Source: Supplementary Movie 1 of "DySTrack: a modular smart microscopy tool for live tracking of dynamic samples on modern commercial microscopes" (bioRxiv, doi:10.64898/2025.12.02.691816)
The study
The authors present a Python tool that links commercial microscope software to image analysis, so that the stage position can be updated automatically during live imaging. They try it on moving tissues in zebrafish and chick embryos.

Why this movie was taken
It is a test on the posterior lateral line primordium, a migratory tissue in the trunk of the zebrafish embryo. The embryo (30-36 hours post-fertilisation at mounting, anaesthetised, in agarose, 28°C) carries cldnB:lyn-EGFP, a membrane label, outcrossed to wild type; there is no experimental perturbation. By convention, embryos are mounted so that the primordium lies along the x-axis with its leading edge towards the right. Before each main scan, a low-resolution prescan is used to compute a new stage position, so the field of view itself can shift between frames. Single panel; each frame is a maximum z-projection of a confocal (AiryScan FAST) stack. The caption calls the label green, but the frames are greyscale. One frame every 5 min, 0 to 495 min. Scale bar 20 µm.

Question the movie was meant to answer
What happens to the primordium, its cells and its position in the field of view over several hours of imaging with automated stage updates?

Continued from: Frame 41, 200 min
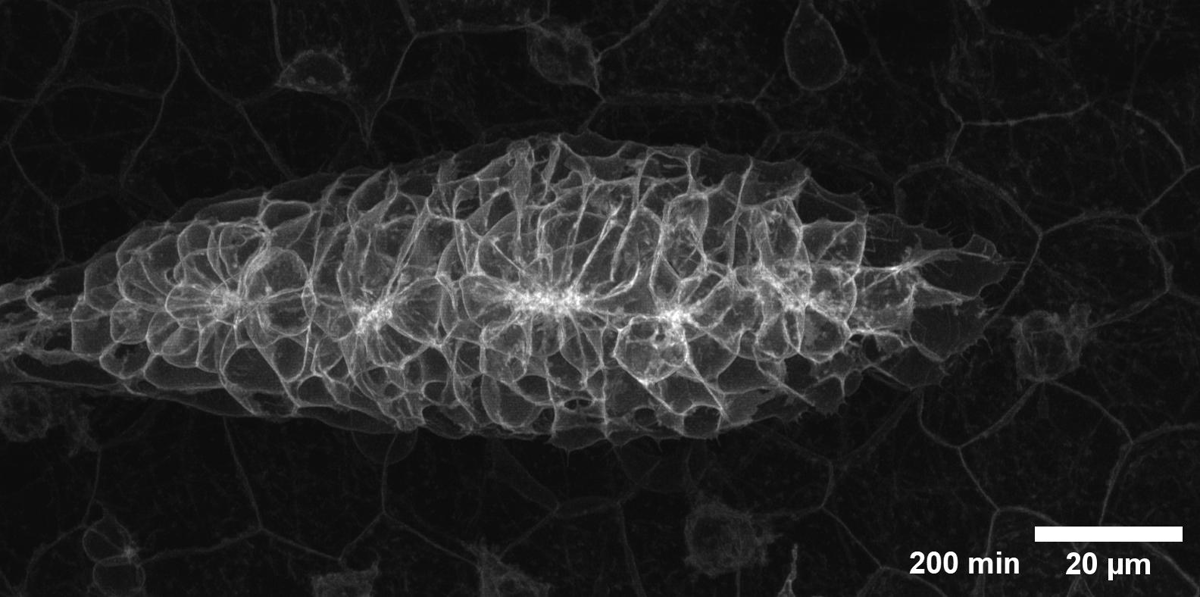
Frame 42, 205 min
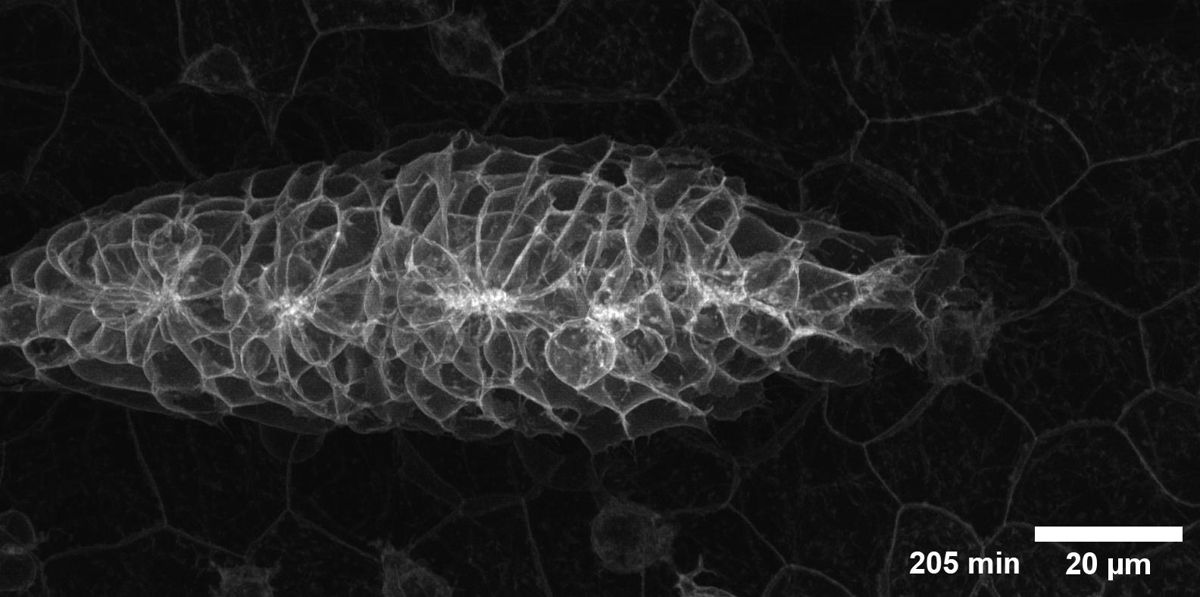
The leading cells keep pulling ahead, and the resulting strain now shows as a narrow, drawn-out snout. Against the overlying skin, the tip gains about 7 µm in 5 min (1.4 µm/min), whereas the middle, nascent and front foci gain only about 4 µm. Between the front focus and the tip, membranes that outlined rounded cells at 200 min become taut, lengthwise strands, as expected if leader traction loads the junctions of followers that have not yet caught up. The textured round cell still moves with the skin while the tip reaches past its upper edge, so it does not block advance.

The rear focus lags, gaining only 1-2 µm, so its gap to the middle focus reopens to about 25 µm while the rearmost rosette closes on it. One interval cannot show whether this begins separation.

Beneath the nascent focus, the angular cell becomes a smooth sphere of 9-10 µm still touching the apices, strengthening the case for mitotic rounding; no furrow is visible yet.

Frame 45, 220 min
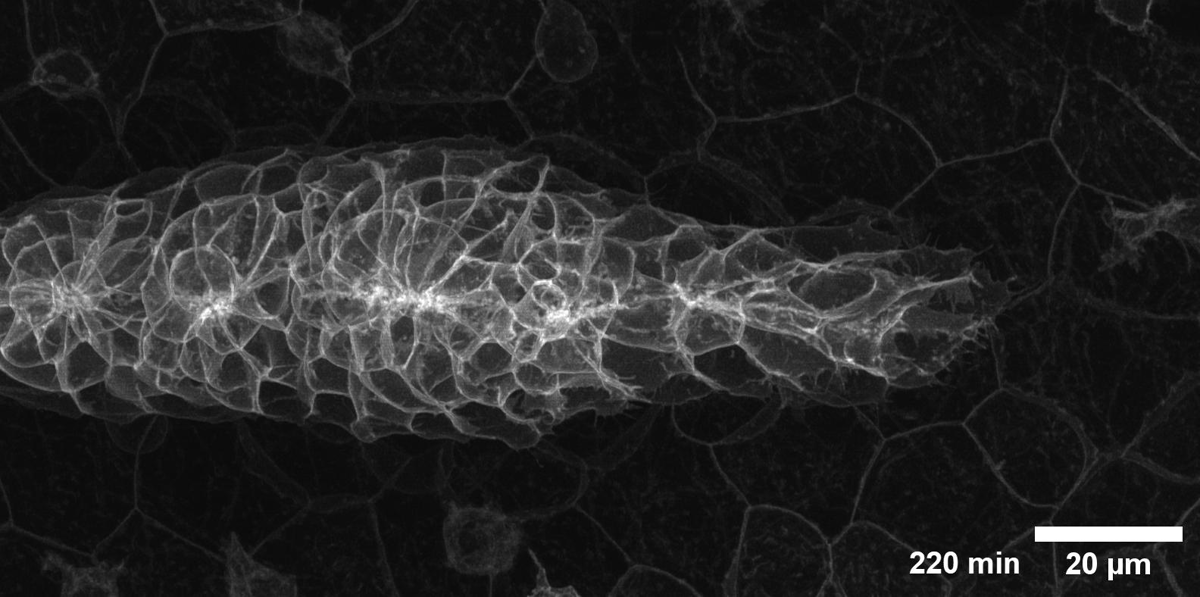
The primordium is now stretching along its whole length, in a gradient that rises toward the front. Against the overlying skin, the tip gains about 27-30 µm in 15 min (1.8-2 µm/min), the front focus 16-19 µm, the nascent 14 µm, the middle 12 µm, the rear 11 µm and the rearmost only 6-9 µm. Leaders pulling on followers would produce this, but so would trailing cells slowing by themselves; membranes cannot separate the two. Most strain falls ahead of the front focus, where flattened, elongated cells occupy the former snout, which has widened behind a broad, spiky lamella. Followers have probably spread there too. The textured round cell can no longer be distinguished as the tip passes it.

The rear-to-middle gap changes little (26-28 µm), so the lag seen at 205 min was not the start of separation there. The rearmost rosette instead drops back by 2-3 µm, still broadly attached.

The sphere beneath the nascent focus has probably divided: by 210 min it is replaced by smaller rounded profiles around a bright junction, and by 215 min no sphere remains. A ring about 4 µm wide at that focus could be an apical lumen or a small rounded process.

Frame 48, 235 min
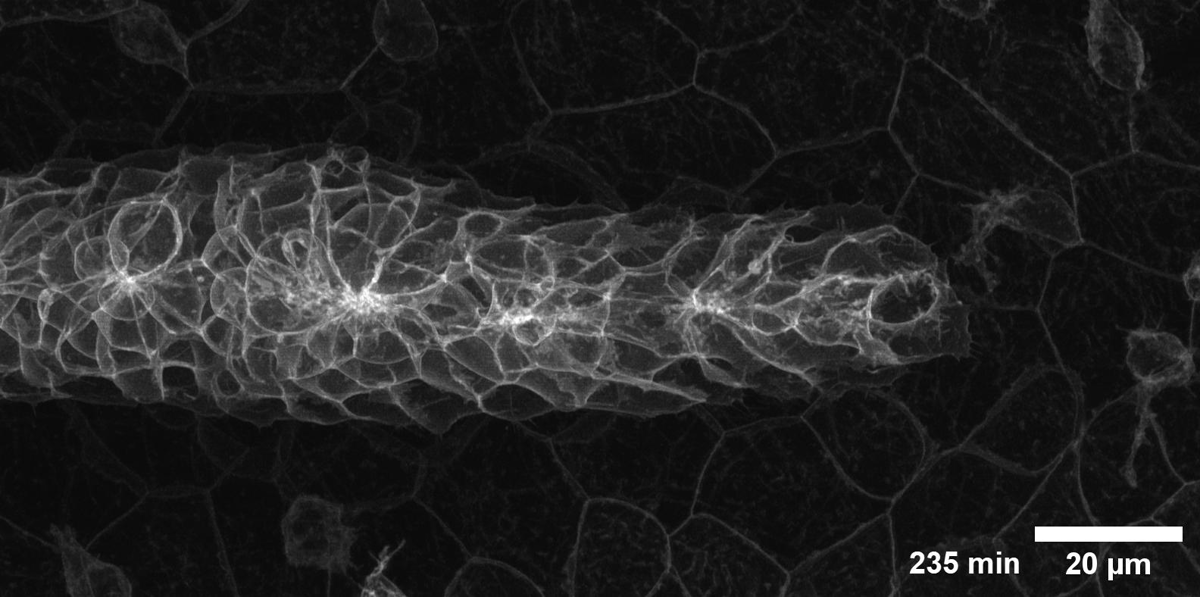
The stretch is being passed back through the primordium: cells behind the leaders are now catching up, while the rear lags. Against the overlying skin, the tip slows to about 17-19 µm in 15 min (1.2 µm/min) and the front focus overtakes that pace at about 25 µm; the nascent, middle and rear foci gain about 17, 15 and 10 µm. The drawn-out front therefore shortens and its edge becomes blunter, while the gap behind the front focus widens from about 17 to 25 µm. Followers probably add their own traction as junctional tension recoils.

The rear-to-middle gap also reopens, from 27 to 32 µm, so separation there is again possible. The middle streak has drawn most of its apices into one compact focus with radiating cells, strengthening the merged-rosette idea, but a diffuse granular patch trails behind the focus, so the merger is not complete.

A round cell at the rear focus reaches about 10 µm, probably entering mitosis. A fringed, 9 µm ring advances with the tip, so it is not the textured skin-associated cell. At 225-230 min it was a dark cup between leaders, open toward the front, so it is more likely a gap enclosed by leading lamellae than a rounding cell.

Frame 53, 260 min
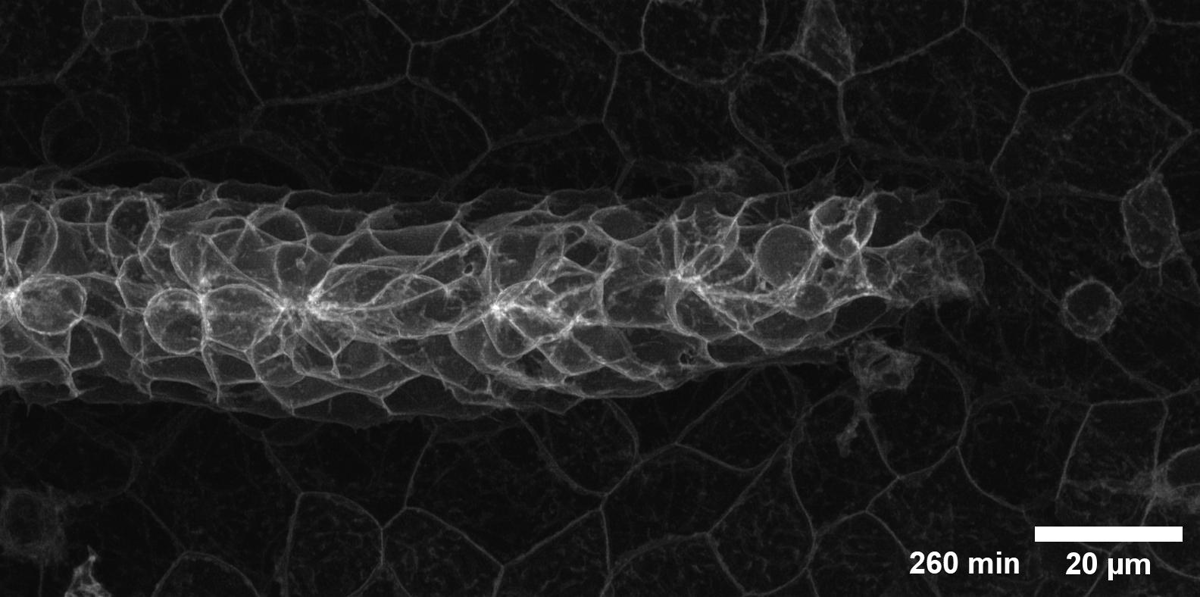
The primordium keeps migrating, and strain is now concentrating toward its rear, so the rear rosette is becoming a better candidate for the next deposition. Against the overlying skin, the tip advances roughly 34 µm in 25 min (1.4 µm/min); the front and nascent foci gain 36-37 µm, the middle about 31 µm and the rear only 23 µm. The rear-to-middle gap holds near 32-36 µm until 250 min, then reaches about 40 µm. The front moves almost as a unit, so this widening probably reflects slowing at the rear. There is no thin neck.

The merged middle rosette is probably splitting again under this stretch. The granular patch trailing its compact focus sharpens by 250 min into a small apical convergence about 13 µm behind, and 16 µm behind by 260 min, with its own cells gathered round it. In other work, slowing the trailing cells likewise stretches the primordium and splits existing rosettes [PMC12190344].

The sphere at the rear focus gives way to two adjacent round cells by 250 min, a probable division. Behind the tip, a sphere of 9-10 µm at 255 min is followed by a smooth round cell and a smaller, partitioned one; division is possible but unproven. The fringed ring among the leaders loses its identity. At 260 min a skin-associated round cell overlaps the lamella, so the exact tip is uncertain.

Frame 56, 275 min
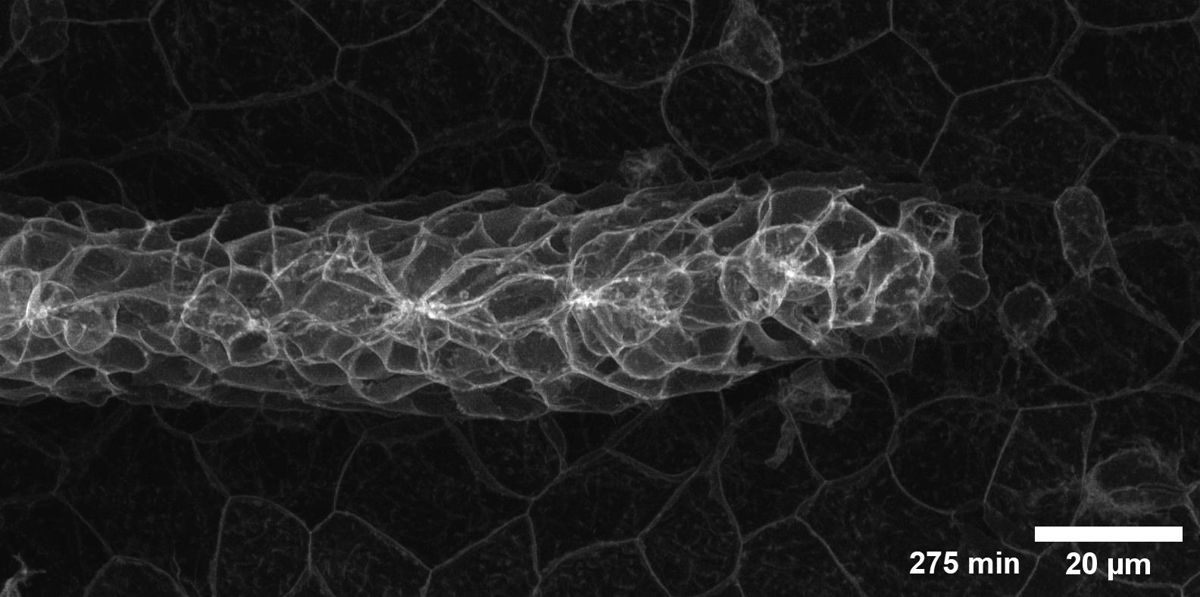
The primordium keeps migrating, with its middle cells closing up on a slower front while pulling away from the rear. Against the overlying skin, the tip gains about 17 µm in 15 min, but only about 8 µm of it in the last 10, compared with about 24 µm at the front focus, 21 µm at the nascent and 26 µm at the middle. The front shortens into a blunt, crowded end with small round blebs, suggesting leaders have lost net traction. Followers probably generate force themselves: serrated membrane sheets spread within the nascent rosette and along the lower margin at 270 min. In other work, followers also extend such polarised protrusions [PMC7688310].

The rear focus gains only about 13 µm, so its gap to the middle widens from about 40 to 52 µm. The small convergence between them gains roughly 17 µm, so it drops from 16 to about 23 µm behind the middle focus and most new strain lies ahead of it; for now it lags with the rear. The tissue remains broad there, so deposition has not visibly begun.

The smooth sphere behind the tip is lost without identifiable daughters.

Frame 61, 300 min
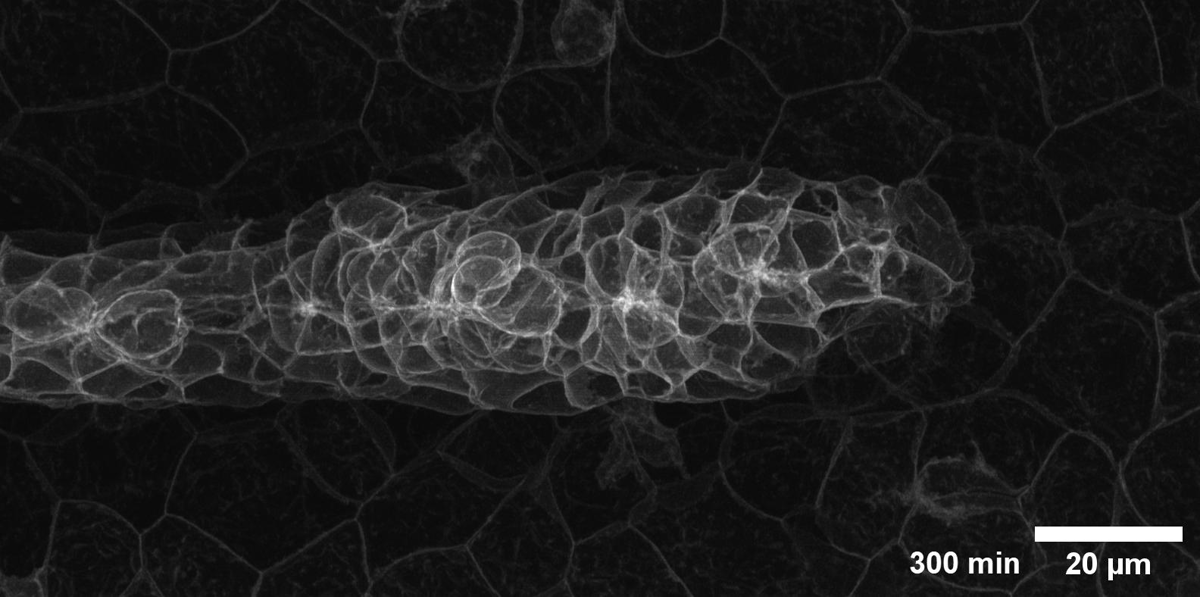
The primordium is compacting again, as its rear and middle close up on a slower front. Against the overlying skin, the rear focus gains about 28 µm in 25 min, the small convergence 30, the middle 25 and the nascent 28, but the front focus only 18. The tip barely moves until 285 min, then surges, mostly between 290 and 295 min, gaining about 20 µm overall and ending as a spiky point. It passes two skin-associated round cells, one of which overlaps its outline, so lamella shape there is uncertain.

The small convergence moves from about 23 to 18 µm behind the middle focus, while its distance from the rear stays near 30 µm. It is therefore now moving with the front group rather than lagging further. Lengthwise-drawn cells and a narrower body behind it make that the likelier future separation site.

Above these foci, a sphere at 280 min is partitioned by 285 and becomes two round daughters by 295, a clear division. Ahead of the middle focus, a sphere of about 11 µm becomes overlapping round profiles, possibly dividing.

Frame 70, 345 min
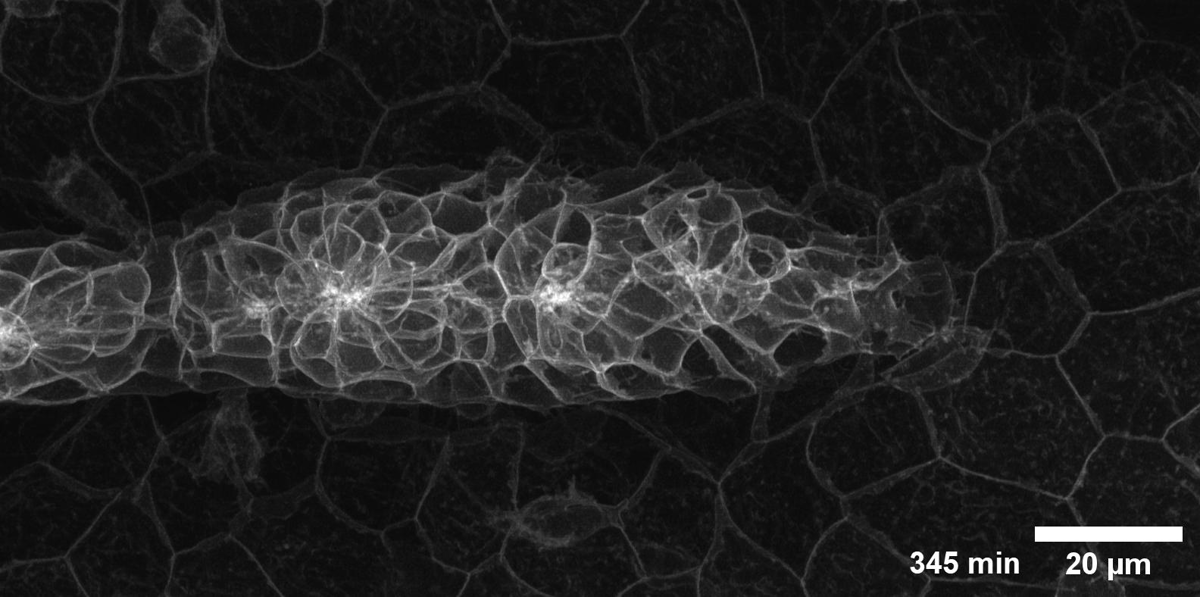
The primordium keeps migrating while its rear half resolves into two discrete rosettes. Against the overlying skin, the tip gains about 53 µm in 45 min (1.2 µm/min), the front and nascent foci 45-46 µm, the middle 41-43 µm, the small convergence 47 µm and the rear 44 µm. The small convergence closes from about 18 to 12-13 µm behind the middle focus, mostly between 320 and 330 min, supporting its absorption into that rosette.

Behind it, a transverse seam becomes a clear boundary by 345 min, with both faces rounded and flatter cells still bridging the margins. The next separation is therefore probably being prepared here by changes in shape and cohesion, since the rear rosette has not yet slowed.

At the middle rosette, a 9-10 µm sphere behind the focus gives way by 325 min to two smaller, adjacent round cells, a probable division. The overlapping round cells ahead of that focus are replaced by slender cells radiating from it as it brightens, as if regaining apical constriction. Beside the front focus another fringed sphere of about 9 µm at 325-335 min is lost by 340 min, with only a smaller round cell in its place. The leaders taper again beneath a thin, spiky lamella.

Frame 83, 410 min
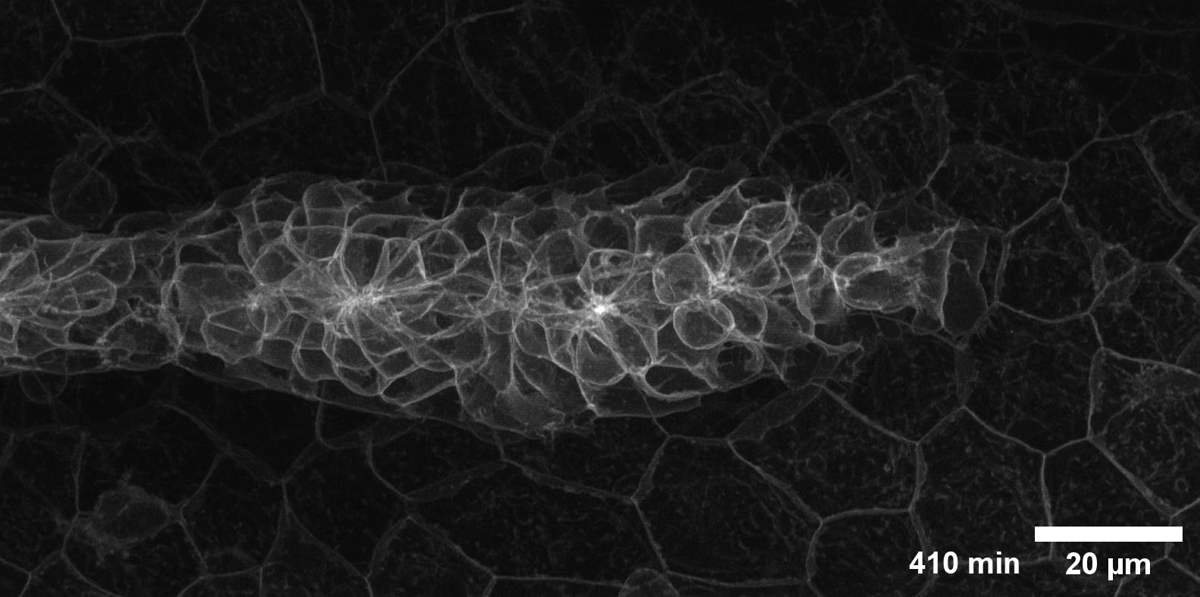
The primordium keeps migrating almost as a unit while cells divide within it, so separation at the rear is prepared but not under way. Against the overlying skin, the middle, nascent and front foci gain about 60-65 µm in 65 min (roughly 0.9-1 µm/min), the small convergence about 58 µm and the tip about 60 µm. The rear focus, now at the edge of view, roughly keeps pace, so the boundary ahead of it persists without becoming a thin neck. The main body broadens ahead of this narrower bridge.

Three cells divide. Just behind the tip, a large textured cell becomes a 10 µm sphere by 380 min; by 395 two 7 µm spheres lie along the migration axis, a clear division. The tip gains only about 5 µm from 380 to 390 min, then about 15 µm by 400; mitotic rounding may briefly weaken leader traction, but one coincidence cannot prove it.

Just behind the nascent focus, a cell rounds up by 385-390 min and is two overlapping round cells by 395, a probable division. Between the nascent and front foci, another sphere is replaced by two adjoining 8 µm cells by 410 min, very probably daughters still beside the apices. A sphere near the small convergence is lost without traceable daughters.

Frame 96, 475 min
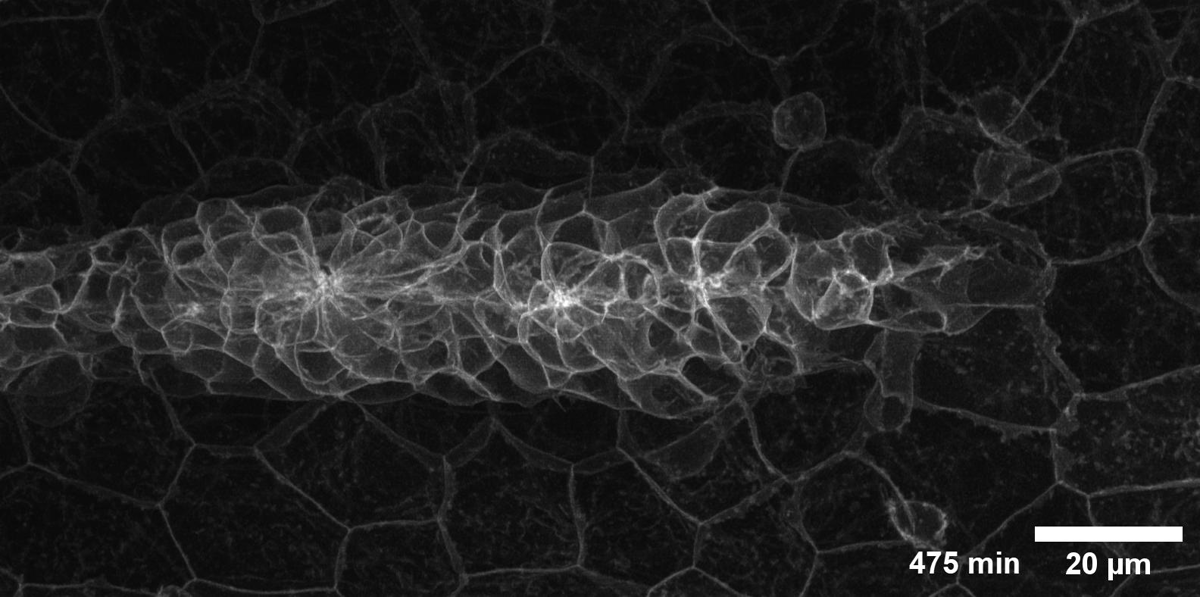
The primordium keeps migrating as a cohesive train while its front rosettes space out. Against the overlying skin, the middle and nascent foci gain about 59 µm in 65 min (a steady 0.9 µm/min), the front focus about 63 µm and the small convergence 56 µm; the tip runs ahead in the last 5 min, when its thin lamella surges forward by 8-9 µm. The nascent-to-front gap widens from 16 to about 20 µm, mainly between 440 and 455 min. The small convergence now lies about 18 µm behind the middle focus, up from 14, so its absorption is less complete than I suggested.

Just behind the thin, spiky leading lamella, a few cells group around bright junctions, possibly the start of another rosette. The paired daughters beside the front focus lose their roundness by 430 min among radiating cells, suggesting they rejoined the rosette. A flat lower-margin cell becomes a fringed 10 µm sphere by 420 min and two smaller overlapping cells by 430, a probable division. In the bridge behind the main body, a textured 9-10 µm sphere at 440-450 min becomes two adjoining round cells by 455, a clear division, so proliferation continues at the prospective separation site.

The bridge toward the rear rosette remains broad. The rear focus is out of view, so deposition cannot be judged.

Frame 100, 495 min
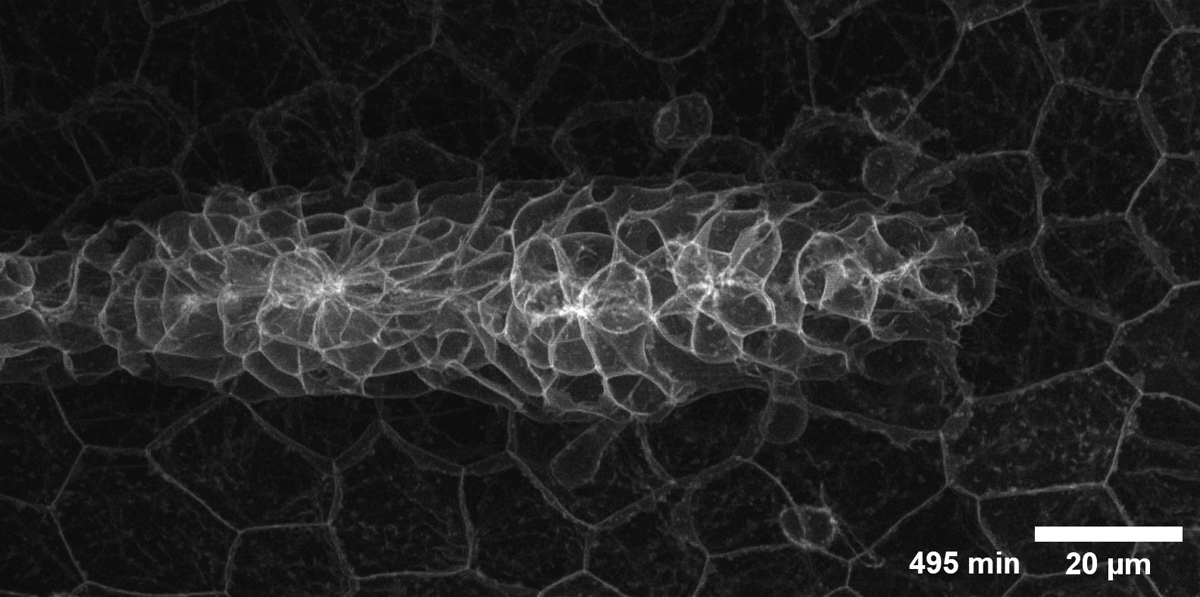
The primordium ends the movie still migrating, with followers closing up on leaders that stalled and then recovered. Against the overlying skin, the middle, nascent and front foci gain about 16-18 µm in 20 min (0.8-0.9 µm/min). The tip gains only about 7 µm, nearly all after 485 min, as its broad lamella gives way to a blunter, spiky end. Its traction has probably fallen briefly while followers kept moving.

Just ahead of the nascent focus, a cell rounds up by 485 min and is a smooth sphere of about 9 µm by 495, still touching the apices, so it is probably entering mitosis; no furrow is visible. A second rounded cell beside the front focus may be following.

Cells now curve around the small convergence, giving the main body a rounded rear behind which a narrower bridge persists. That remains the likely separation site, but no deposition there is seen. Summed over the movie, the tissue has travelled roughly 0.5 mm, about three field widths, while dividing and remodelling its rosettes.

